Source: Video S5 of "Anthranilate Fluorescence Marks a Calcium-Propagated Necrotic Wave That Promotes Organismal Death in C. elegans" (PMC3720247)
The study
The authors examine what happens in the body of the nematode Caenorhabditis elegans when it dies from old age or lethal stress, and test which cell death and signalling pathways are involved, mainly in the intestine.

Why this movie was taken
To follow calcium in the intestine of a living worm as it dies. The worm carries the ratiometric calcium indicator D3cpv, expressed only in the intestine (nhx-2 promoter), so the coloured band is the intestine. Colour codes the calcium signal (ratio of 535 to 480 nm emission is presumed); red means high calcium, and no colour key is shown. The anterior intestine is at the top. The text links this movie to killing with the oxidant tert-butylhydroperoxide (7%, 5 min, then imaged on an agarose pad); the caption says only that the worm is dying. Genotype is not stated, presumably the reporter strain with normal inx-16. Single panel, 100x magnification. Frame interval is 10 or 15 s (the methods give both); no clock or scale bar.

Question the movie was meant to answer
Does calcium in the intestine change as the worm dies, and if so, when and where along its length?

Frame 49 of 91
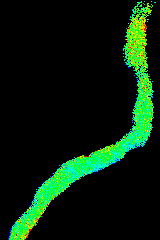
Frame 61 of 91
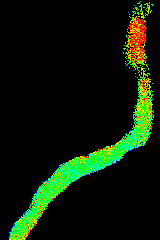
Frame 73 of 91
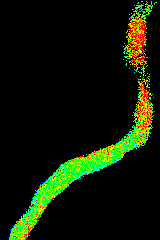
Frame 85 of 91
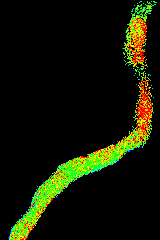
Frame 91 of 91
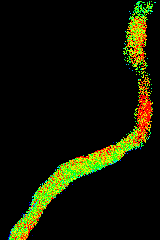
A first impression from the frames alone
The overload may be a transient of similar length in successive cells, each starting its own decline. The frames show the front half of the block becoming strongly high around frames 52-57 and easing around frames 78-83. The rear half follows a few frames later in both directions (high around 57-61, easing around 85-91). The front end of the second stretch turns high around 61-67 and may be easing by 88-91. The fall thus trails the rise by very roughly 25-30 frames (about 4-8 min, given the 10 or 15 s interval) at each place. If the dwell time is fixed, the fall is set locally by the rise, for example by store emptying, acidification or membrane failure in each cell. A uniform chemical or optical change over the whole worm would not give that order. The sequence is seen; the fixed dwell is inference from only two or three sites. The saturated display hides the true peak times.

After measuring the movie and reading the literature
Front gut's calcium signal eases; no fixed duration
In one dying worm the calcium signal at the front of the gut rises, peaks and eases slightly, but the next stretch of gut keeps rising past the time a pulse of fixed length would have peaked, and the paper already plots this front-end fall.

As this one worm dies, its intestinal calcium signal climbs first at the front. The first reader saw the front ease first too, and proposed that each cell has a transient of similar length. The order within the front block is real. The common length is not supported. Three tests it needs could not be run: half-fall against half-rise (0 of 9 positions reach half-fall), separate donor and acceptor signals, and a second calcium worm.

What is seen: converting colour to a relative ratio, the front half of the anterior block peaks near frame 63 and loses 10% of its rise by 82; the rear half peaks near 71 and loses 10% by 89. From a set level to 10% loss takes about 32 frames in 3 of 4 anterior bins and 38-39 in the other. That agreement is what suggested a fixed dwell, but these bins rise within about five frames of one another and may share a cell ring.

The next stretch of gut tests it. Anterior bins peak 13-19 frames after crossing the set level; all 5 second-stretch bins take 24-30 frames, three of them sitting at the last frame. Aligned to their own rise, 3 of 4 anterior bins fall and one is flat, while 5 of 5 second-stretch bins still rise. The sign holds for other alignments, though weakly in two bins for the latest one. Against my reading, the front bin of this stretch dips marginally at frame 91, and a dwell scaled to rise speed remains possible because the scaled lags overlap.

Clipping by the red display is not the reason. Fig S13B, very probably the same worm (best fit 15 s per frame, r=0.989, matching early spikes), shows the anterior trace dropping from about 1.74 to 1.53 while the middle climbs to about 1.85. So the paper plots the fall, although the text discusses only the rise. Averaged worms in Fig 6C stay high for some 800 s, although averaging could hide falls.

Why the front eases is untested. Whole-gut drift is excluded by opposite trends in the same frames. Acidosis is also anterior-first and dims yellow acceptors; with assumed pKa values it could supply part or all of the 12% fall. Real calcium decline is equally possible.

Verdict: an anterior-first wave whose leading region eases slightly, already plotted in the supplement; fixed dwell fails in the one worm available.

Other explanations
1. Fixed-duration transient in successive cells (about 7%). For: 32-frame delay in 3 of 4 anterior bins. Against: 0 of 5 second-stretch bins peak within the anterior range of 13-19 frames; anterior bins rise within about 5 frames of each other, too narrow a range to test a slope, and may share a cell ring.
2. Acidification dimming the acceptor as the main cause of the anterior fall (about 40%; it concerns cause, so it can coexist with the best explanation). For: acidosis is anterior-first in Video S6 (half-fall file frame 103 at the front, 181 at the rear; frames are duplicated in pairs, so no clock) and in S13C and Fig 6E. With assumed textbook pKa 5.7-6.3, pH 6.9 to 6.7 costs 3-11% of acceptor, and a drop to 6.5, as Fig 6E would allow, costs more (values), so acid could account for part or all of the 12% fall. Against: mean Fig 6C stays high while mean pH falls (different worms).
3. Real calcium decline by store emptying, uptake or membrane failure (about 40% as main cause). Ratio data alone cannot tell; nothing here tests it.
4. Blue death fluorescence leaking into 480 nm (about 10% as main cause). For: same region and order; wild-type death fluorescence is bright at the 15 min time point in Fig 7A. Against: weak excitation of anthranilate at 435 nm (established knowledge). Untested.
5. Uniform bleaching, focus or lamp drift (under 5%). Against: 4 of 4 anterior bins flatten or fall while 4 of 5 second-stretch bins rise in the same frames.
6. Clipping or pixel drop-out (under 3%). Against: survives the displayed-pixel filter and is in S13B.

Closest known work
Nearest: PMC3720247 (the source, opened). S13B contains the anterior peak and fall with continued rise behind it; what is left as new is only the negative local-timing test in one worm. PMC5863043 (opened, passages): anterior-to-posterior calcium wave in dying body-wall muscle before gut necrosis; different tissue, no per-cell duration of gut calcium in the passages read. PMC4721865 (opened, passages): same intestinal D3cpv reporter, higher ratio after a lethal toxin, endpoint only. PMC3735983 (opened, passages): review of the same wave. PMC8471286 (opened, passages): YFP-based FRET sensors lose signal in acid cytosol, in mammalian cells; supports the acid rival. PMC3009963 (not opened, abstract only): YFP dimming by cytosolic acid in dying plant cells.

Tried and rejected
Displayed-pixel filter against drop-out: same result. Pixel bootstrap for timing. Uniform drift: opposite trends in the same frames. A 10 s interval: no admissible alignment with S13B; 15 s fits. Fixed-dwell prediction for the second stretch: failed in 5 of 5 bins, robust to alignment except weak at 0.75. Scaled dwell: neither confirmed nor excluded. My first estimate that acid was unlikely to explain the whole fall was too strong and is withdrawn, since Fig 6E allows a larger pH drop. Half-fall against half-rise, channel separation and a second calcium worm: impossible with these files. Heat and desiccation death-fluorescence movies not opened, as they do not report calcium.

